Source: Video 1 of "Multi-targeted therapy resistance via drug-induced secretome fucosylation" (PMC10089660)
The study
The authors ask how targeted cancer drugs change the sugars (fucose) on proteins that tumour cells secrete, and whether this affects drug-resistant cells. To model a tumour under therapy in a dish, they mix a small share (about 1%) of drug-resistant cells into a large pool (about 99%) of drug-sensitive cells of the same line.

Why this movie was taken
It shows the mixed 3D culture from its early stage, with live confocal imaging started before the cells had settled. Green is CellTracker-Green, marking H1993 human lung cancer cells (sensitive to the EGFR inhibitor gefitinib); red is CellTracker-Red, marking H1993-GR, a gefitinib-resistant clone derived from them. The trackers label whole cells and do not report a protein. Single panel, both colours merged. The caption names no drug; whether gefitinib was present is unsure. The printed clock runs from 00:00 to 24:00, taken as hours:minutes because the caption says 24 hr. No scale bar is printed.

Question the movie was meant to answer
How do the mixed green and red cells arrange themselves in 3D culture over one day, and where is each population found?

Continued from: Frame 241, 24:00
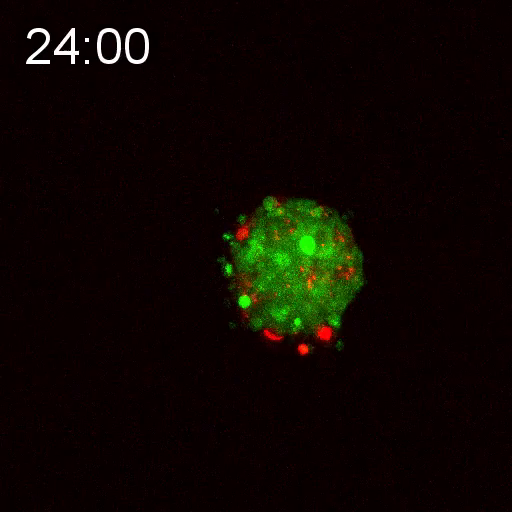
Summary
Sensitive H1993 cells build the aggregate: they gain contacts and pull together, probably through cadherin adhesion and cortical actomyosin tension, although neither is labelled and settling may contribute. At 00:00 they form a loose heap of round cells with H1993-GR cells scattered through it. By 02:45 the footprint has halved although neighbours keep their spacing and visible gaps fall only from about 18% to 6%, so cells are probably also piling up in depth. By 01:45-02:15 patches contract as separate lobes, closing some clefts while tearing others. By 03:30 the lobes turn together, then swing back after 04:00, and by 07:45 they form a mass nearly round in outline, half its starting width and a quarter of its area. Size is nearly steady from about 10:00, but cells keep moving to 24:00: rim cells circle and reverse, interior neighbours separate and stragglers join unevenly. The outline is smoothest around 15:00-16:15, then knobbly again. H1993-GR cells are mostly carried passively at first. One leaves the lower rim at 12:30 and is back inside by 16:15; from about 20:45 the prominent ones bulge outward, and one, probably the same cell, lies beyond the edge by 23:30.

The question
The movie answers this partly. It clearly shows the two populations joining one spheroid whose bulk is sensitive cells (00:00, 03:30, 13:15). At 24:00 the prominent H1993-GR cells sit at the rim or just outside it, while smaller H1993-GR signals persist inside. The minority therefore ends neither fully segregated nor evenly mixed, with a late peripheral bias among its large cells. The paper's two drug-treated movies show a similar bias from their first frame: about two thirds of resistant-cell signals lie in the outer fifth of the radius or beyond it (5 of 8 and 18 of 26). In pancreatic co-cultures, chemoresistant cells also took the outer layer, with weaker junctions proposed as the reason (PMC9135276). Active sorting is not shown here: few cells can be followed, several enter or leave the focal plane, the spheroid may tilt, and imaging of the H1993-GR channel changes at 05:00. Under 2 µM gefitinib the sensitive-cell signal falls by about 90% in a day; here it stays bright, which suits an untreated culture although display scaling varies, so the arrangement should not be linked to the drug.

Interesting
1. Lobes contract and tear before merging (01:45-03:30). Tension within patches may rise faster than bonding between them. Moderately sure of the pattern, unsure of the cause. Blocking E-cadherin stopped spheroid formation in three other lines (PMC6361217). Test with E-cadherin and myosin reporters, myosin inhibition or calcium removal.

2. The rounded spheroid stays fluid: rim cells circle, reverse and change neighbours at nearly constant size (11:45-24:00). Junction turnover may permit this, and could let H1993-GR cells reach the surface and return. Confident that cells move relative to each other; tilting and flow remain possible. Test with volumetric tracking of labelled nuclei and junction photobleaching.

3. Small H1993-GR-dye specks become conspicuous inside the spheroid at 05:00, many smaller than whole cells. They could be fragments, engulfed debris, transferred dye or partial sections. Low confidence that they are new, since they appear in one step with an imaging change; the later increase accompanies a rising channel level. Test with fixed acquisition settings, single-dye controls, a genetic H1993-GR label plus a membrane marker, and a death reporter.

